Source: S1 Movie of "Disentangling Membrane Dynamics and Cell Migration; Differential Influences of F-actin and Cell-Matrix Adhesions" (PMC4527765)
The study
The authors film single, randomly migrating H1299 human lung cancer cells and measure cell shape, F-actin, cell-matrix adhesion complexes (CMACs), cell speed, and protrusion and retraction of the cell edge, using natural variation between cells and over time instead of perturbations.

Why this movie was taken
It shows a representative cell and how its edge changes are mapped. Cells stably express EGFP-paxillin (green, CMAC marker) and RubyRed-LifeAct (red, F-actin marker), on fibronectin-coated glass without serum; no drug treatment is mentioned. Left: confocal fluorescence. Right: the same cell after segmentation and tracking. Green = protrusion (absent in the previous frame); red = retraction (absent in the next frame); blue = short-lived (present in this frame only); gray = stable; white circles = CMAC positions. Other cells on the left are not mapped on the right in the frames checked. Imaged every 5 min; experiments lasted 8 h. No printed clock; some frames may be repeats. Scale bar 10 µm.

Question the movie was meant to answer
Where and when does the cell edge protrude, retract or stay stable, and where are the CMACs, as the cell moves?

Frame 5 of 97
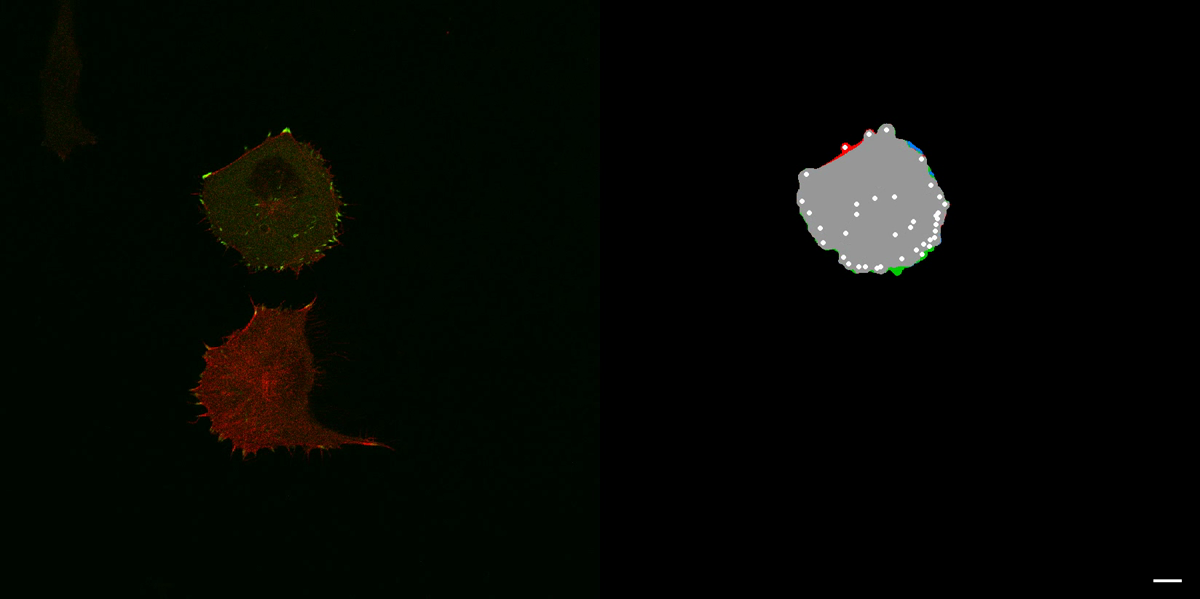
A migrating H1299 cell moves by coupling actin to adhesion. Actin polymerisation pushes the membrane outward, while CMACs, marked here by paxillin, link the actin network through integrins to fibronectin. Myosin contraction then pulls on these anchors, and the rear advances when they yield or disassemble. With no drug or imposed gradient, the experiment asks how one cell's spontaneous edge movements are distributed around its perimeter, and how they relate to its CMACs.

The mapped cell is well spread, about 50 µm across, and only weakly polarised. Its likely rear is the smooth, nearly straight margin beside the nucleus, the dark area that excludes both markers. LifeAct lines this margin, which spans two bright paxillin-rich corner adhesions, an arrangement suggesting a contractile actin cable under tension. Membrane is withdrawing there, taking in one CMAC site. On the opposite side, facing the neighbouring cell, small protrusions extend close to a dense row of peripheral CMACs, where new lamella probably gains traction. Short-lived patches on one flank show membrane that extended but was not kept.

Most of the footprint is stable, so the cell is remodelling its rim rather than translocating quickly. One interval cannot establish a lasting direction. The neighbour, richer in LifeAct signal, has a spiky edge and a long tail.

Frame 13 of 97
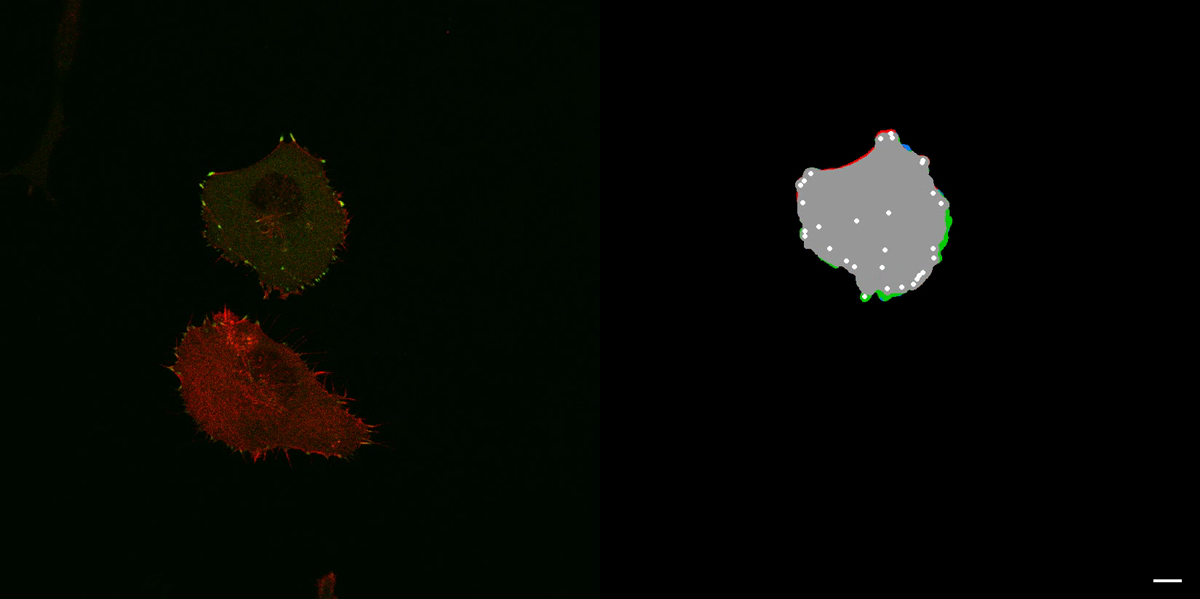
The polarity suggested earlier has held for about 40 minutes: the cell withdraws at the margin beside its nucleus while the opposite side advances in bursts. The rear corners have moved little and keep their paxillin-rich CMACs, but the LifeAct-lined edge between them has bowed inward. An actin cable pulled between two fixed anchors would do this, so these adhesions probably hold against contraction while unanchored membrane yields.

The front has gained roughly 9 µm. It protruded strongly at first, paused with a small local retraction, then resumed at a neighbouring spot, and the latest growth also includes one flank. Protrusion outpaces retraction, so the spread area has grown by about 12%. CMACs appear within or just behind the new lamella, consistent with fresh adhesions securing membrane pushed out by actin. The dense row on the flank has thinned, suggesting turnover.

The adjacent cell turned its tail into a protrusion: about 10 minutes ago the anchored tip swelled into a LifeAct-rich lobe, and the bay between lobe and body then filled, so the tail vanished without its tip being pulled in. Actin assembly can thus restart at a former rear. This cell now also faces the mapped cell with a LifeAct-rich edge, across a narrowed gap.

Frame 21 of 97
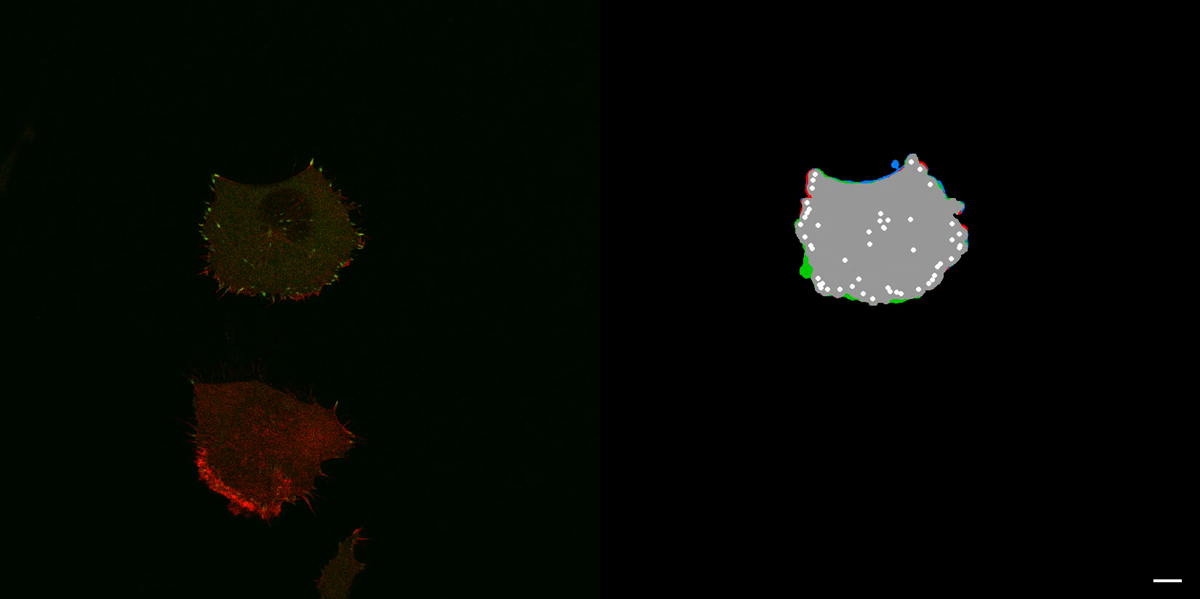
One of the rear anchors has given way. The margin beside the nucleus kept retracting for about 35 minutes, by roughly 10 µm, drawing the nuclear-side corner into a thin, CMAC-tipped spike that then withdrew. Contractile pull probably exceeded what those adhesions could hold. The edge now hangs as a concave arc between the surviving corner and a CMAC farther along the flank, and has nearly stopped in the last interval, perhaps because anchorage again balances tension. So the earlier view that both corners hold applied only for a time.

The front mainly widened instead of advancing: successive protrusions filled the notch beside the earlier bulge, and CMACs now line the new edge. The nucleus has moved forward by several micrometres, so the cell body is following.

The neighbour has reversed polarity. LifeAct left its facing edge and now concentrates along the far side; its tethered tip pulled back about 17 µm within the last frame interval, leaving thin fibres that resemble retraction fibres. Contact repulsion is possible, but no clear contact is visible.

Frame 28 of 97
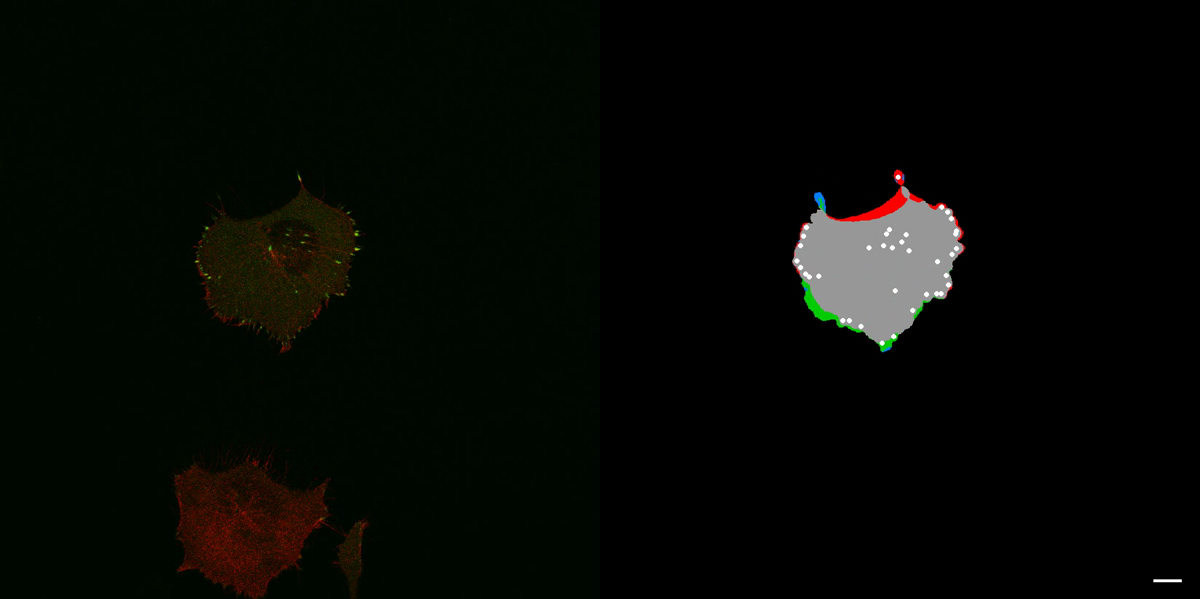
The cell has shifted from reshaping its rim to translocating, with front and rear now moving together. For about 10 minutes only small edge changes occurred. Successive protrusions then built a tapered lamella, carrying the leading tip about 16 µm forward over the 35-minute interval, while the rear arc withdrew about 13 µm and the nucleus followed. CMACs appear behind the new edge, so adhesion probably stabilises lamella after actin extends it.

At the rear, the far corner has lost its mapped CMACs, leaving fine fibres. The opposite anchor became a CMAC-tipped spike that slipped several micrometres but still tethers the cell; its mapped tip is now marked for retraction. Contraction probably overcomes these adhesions one by one.

The paxillin spots beneath the nucleus behave differently. Those that can be followed stay almost fixed relative to the glass, for up to about 50 minutes, while the cell slides over them. The cluster keeps up with the nucleus because new spots appear farther forward, so these are probably substrate-bound ventral adhesions that are continually replaced.

The neighbour quickly lost its LifeAct-rich rim, yet kept moving away, drawing out and retracting another tail. Its withdrawal therefore does not depend on one lasting actin-rich front.

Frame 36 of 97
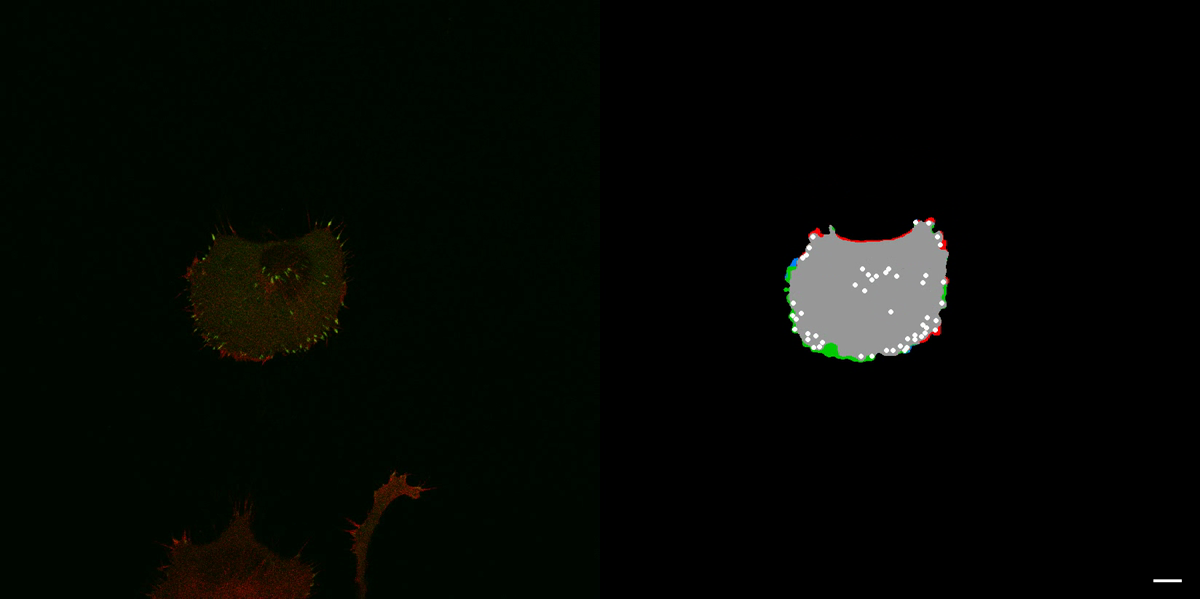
The cell's rear is now catching up with its front, so the body becomes slightly shorter and its tapered front turns blunt. Over about 40 minutes the leading tip gained only about 4 µm while the rear arc withdrew about 7-10 µm. Protrusion instead filled both sides of the tip within 10-15 minutes, roughly doubling the width of the front, then shifted toward one flank; the cell as a whole did not get wider. Actin growth probably favours stretches of rim beside existing adhesions over a single fixed tip.

The tethering spike withdrew about 16 µm in steps, splitting into CMAC-tipped fingers before a blunt corner remained. The fast early retraction around it then slowed to a thin, even withdrawal of the arc, as expected if tension is again shared between two anchored corners. The far corner carries mapped CMACs again, so its earlier loss was temporary. A thread briefly mapped as protrusion behind the cell is probably a leftover retraction fibre.

Beneath the nucleus the paxillin spots have gathered into a row, from which LifeAct bundles now point toward the front, probably stress fibres forming on these adhesions. In migrating U2OS cells, thin contractile bundles assemble mainly under the nucleus (PMC7877910).

The neighbour moved farther away, while the slender cell beside it extended a LifeAct-rich, fan-like tip.

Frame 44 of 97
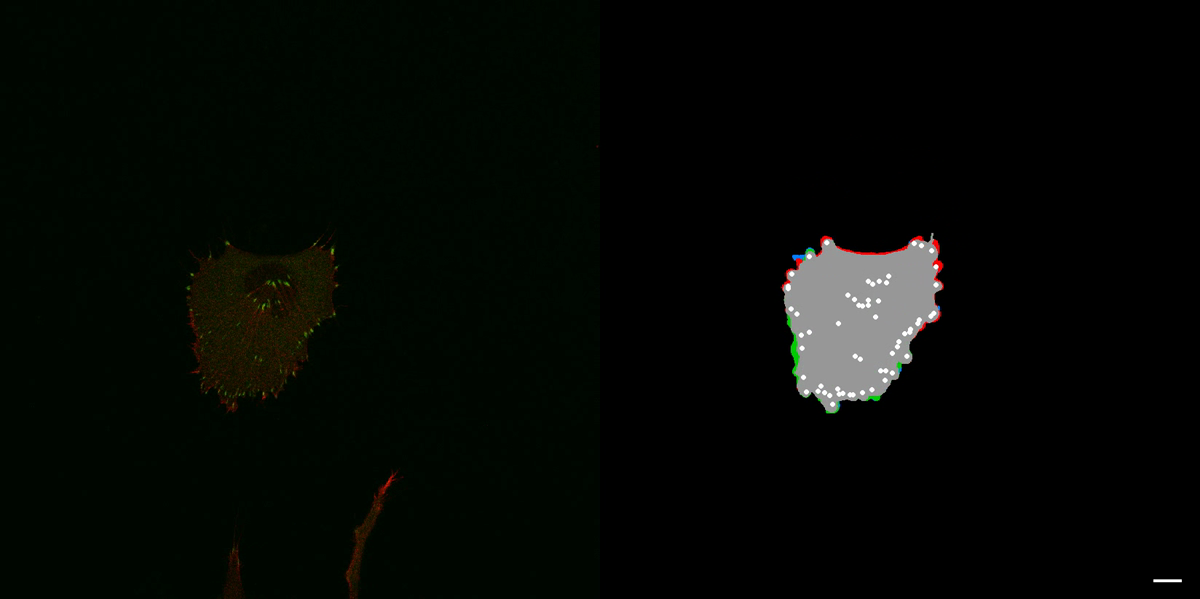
The cell has resumed directional advance, protruding faster than its rear retracts, so it lengthens and tapers toward the front. Over about 40 minutes the leading tip gained roughly 18 µm, the rear arc moved about 5 µm and the nucleus followed. Advance came in pulses: a burst near one front corner, smaller extensions, then a broad sheet across the front, after which growth shifted to the adjoining flank. CMACs line the new edge within one or two intervals, consistent with fresh adhesions securing each actin-driven extension.

The LifeAct bundles that start at the paxillin row beneath the nucleus have become a conspicuous fan pointing forward, and a second paxillin row has appeared ahead of the first, which has barely moved on the glass. If these bundles contract, as stress fibres do, they would pull the cell body against fixed adhesions; the movie does not report force.

The opposite flank withdrew gradually and now runs obliquely, scalloped with CMACs at its outward points. Contraction probably draws membrane in between these anchors, as along the rear arc, where two CMAC-bearing corners persist. Adhesion sites therefore accompany both advancing and retracting margins; position alone does not predict edge behaviour.

The departing neighbour left only a thin tail in view, and the slender cell's fan collapsed into a narrow LifeAct-rich tip.

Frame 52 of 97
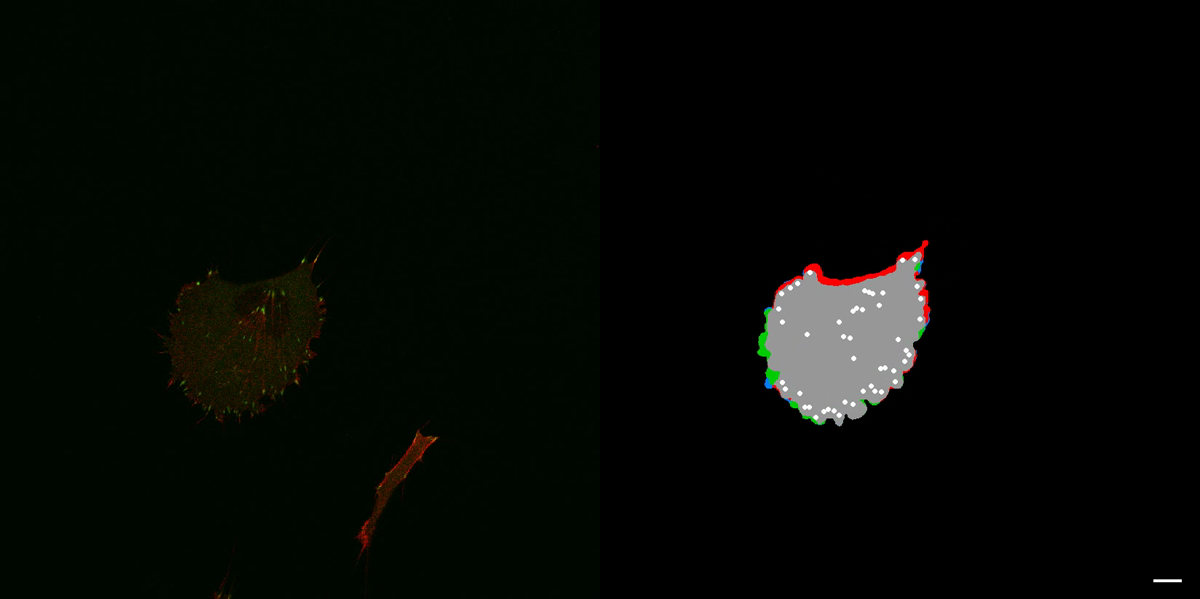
The cell is turning: protrusion has shifted from the front tip to the adjoining flank, which gained roughly 10 µm over about 40 minutes against about 4 µm at the front. Growth still comes in pulses. The flank bulged first, changed little for a while, then the front-flank corner, the whole front and the flank again extended, with CMACs soon mapped along the rounded margin.

The rear keeps pace, its arc withdrawing about 10 µm, slowly at first and fastest in the latest interval. The corner beside the growing flank slid inward, still carrying CMACs, while the far corner was drawn into a CMAC-tipped spike, tilting the arc. Unequal anchorage would let contraction pivot the cell this way. The spike's thread flickers between protrusion and retraction, so it is probably a retraction fibre rather than new growth.

The slender cell's tip advanced about 18 µm, then its rear withdrew, making it a short, LifeAct-rimmed spindle.

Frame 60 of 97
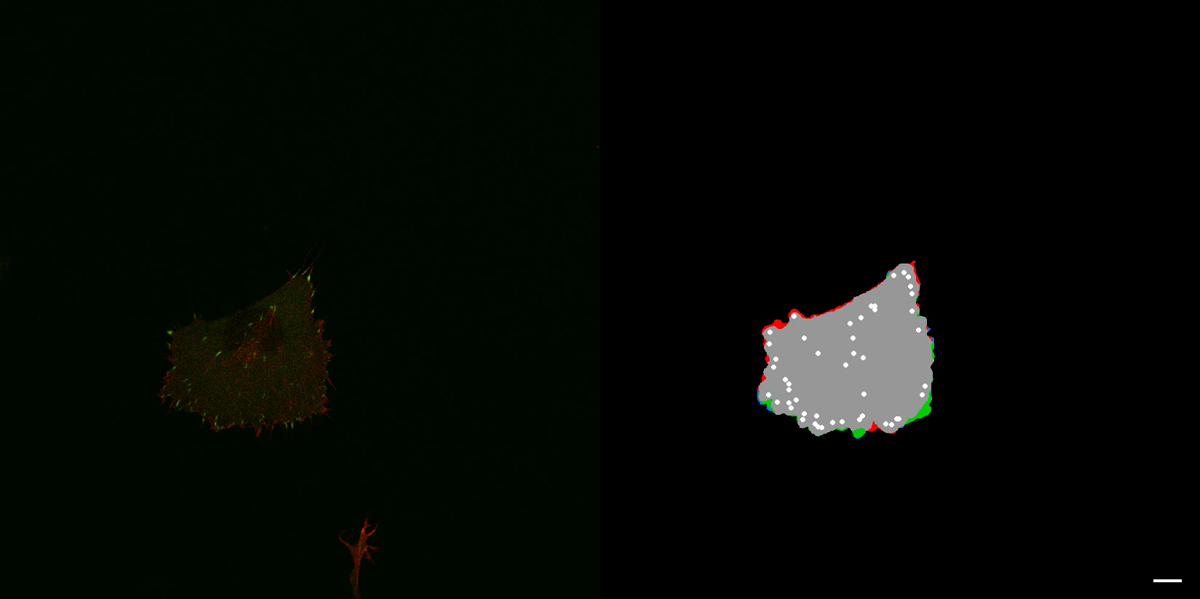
The turn has not lasted. Over about 40 minutes protrusion crossed to the opposite front corner, on the flank that had been oblique and withdrawing. A bulge started there, and the cell kept most of it but lost part beside it, leaving a notch. It then refilled the notch and extended a broad sheet along that flank, gaining roughly 15 µm against about 4 µm at the leading edge. Competition between actin-rich regions for a shared activator could switch sides like this. CMACs remain sparse along the new flank, so the membrane can persist at first without a dense mapped row.

The rear corner on the earlier growing side slid forward about 17 µm while the spiked corner shortened only about 7 µm and kept its CMACs. The arc is now a slanted, nearly straight edge, consistent with contraction swinging it around the firmer anchor.

The slender cell reversed. It thinned at its middle, then lost its leading half by a recoil of about 35 µm within one interval, into the LifeAct-rich end that had been its rear. It almost left view, then a branched, LifeAct-rich tip re-entered there, probably the same cell turning back again.

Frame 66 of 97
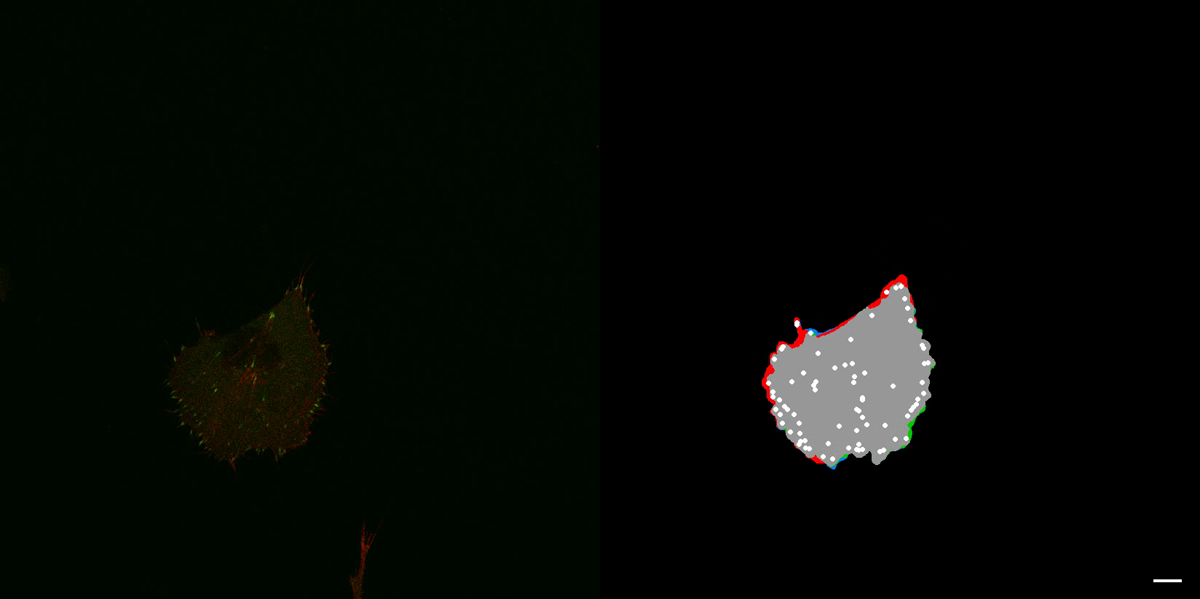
The cell has returned to advancing along its original axis, with the front gaining about 11 µm in 30 minutes. Protrusion began at the middle of the front, spread within two intervals into a broad sheet reaching one side, then moved to the other front corner. It has now dwindled to small, partly short-lived patches. A local burst of actin assembly probably spread along the rim before losing strength.

The flank sheet noted earlier as poor in mapped CMACs acquired a dense row while its edge stopped and slightly withdrew, before regrowing nearby. Adhesions may therefore mature as protrusion pauses rather than initiate it. The front also has many CMACs now.

The rear arc followed by roughly 6 µm, fastest early; later retraction concentrated at the corners, including the persistent anchor, rounding the cell. A CMAC-tipped thread reappeared where a small bump had withdrawn, probably a retraction fibre briefly refilled with actin.

The slender cell lost its branches, leaving a narrow tip.

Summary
This H1299 cell crawls by extending actin-driven lamella, anchoring it through paxillin-containing CMACs, and pulling its rear free, presumably by myosin contraction. From about 20 min the nuclear-side margin withdrew while the opposite side advanced. One rear corner gave way by about 1 h 40 min, and coordinated translocation followed by about 2 h 15 min. The front then broadened as the rear caught up (to about 3 h) and advanced again (to about 3 h 35 min). Protrusion favoured one flank (to about 4 h 15 min), then the other (to about 5 h), before returning to the original axis. After the last note (frame 66, about 5 h 25 min), the slanted rear and its long-lived anchor collapsed (frames 67-73) and the cell spread into a wide fan, up to about 75 µm across, with long LifeAct bundles running from CMACs under the nucleus toward the front. LifeAct-rich lobes briefly grew from the rear (frames 79-81, 85, 90-91) and were pulled back, and late growth again favoured one flank. Between frames 5 and 66 front, nucleus and rear each moved roughly 60-70 µm, about 12 µm/h; over 8 h the cell centre moved about 108 µm. Polarity persisted for hours while individual protrusions shifted within tens of minutes. Rear anchors repeatedly held, slipped and reformed.

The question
The movie answers this well for one cell. In frames 5-66, 72% of protruded area lay within 60° of the direction of travel and 76% of retracted area within 60° of the opposite direction, partly by definition, since edge change produces travel. Protrusion comes in patches that change place (frames 5, 21, 36, 52). Retraction concentrates along the nuclear-side arc and its corners (frames 36, 52, 66), with smaller withdrawals along flanks. About 92% of the footprint is stable in each interval, and short-lived patches make up about 9% of the changed area. Edge CMACs are densest at the front and flanks and fewer at the rear, where they sit mainly at the corners; another group lies under the nucleus. They accompany advancing, stable and retracting edges, so position alone does not predict behaviour. The rear is not barred from protruding, as the late lobes show. One cell sampled every 5 min cannot resolve fast edge cycles or establish causality or generality.

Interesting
1. The cell slides over its inner adhesions. Individual paxillin spots under the nucleus and lamella barely move on the glass (about 1 µm/h against about 15 µm/h for the cell), some for over an hour, while new ones form ahead; a few creep forward. They therefore behave mostly as fixed, replaced ventral adhesions, not sliding ones. LifeAct bundles on them grew strongly around frames 37-49 and again from frame 73. Similar bundles assemble under the nucleus in U2OS cells (PMC7877910), and stationary internal adhesions carry treadmilling stress fibres in fly follicle cells (PMC8610420). I am confident of the stationarity, not of the fibre type or its force. TIRF, a myosin reporter and traction force microscopy would test these.

2. The rear is often a concave edge between CMAC-bearing corners, and tilts when one corner slips (frames 21, 36, 66); cells in another movie of the study also show such edges. Unequal anchorage under contraction could steer the cell. I am fairly confident of the geometry, but tension is inferred. Traction force microscopy, laser cutting of the edge or one anchor, and myosin inhibition would test it.

3. Protrusion switched flanks between frames 44 and 60, and one new sheet gained a dense CMAC row only as it paused (by frame 66). Front regions may compete, with adhesions maturing after extension. In spreading cells imaged faster, new paxillin sites first appear within the lamellipodium itself (PMC2535565), so small early adhesions may be missed here. Confidence is low: this is one episode. Faster imaging with a Rac reporter and local optogenetic Rac activation would test this.

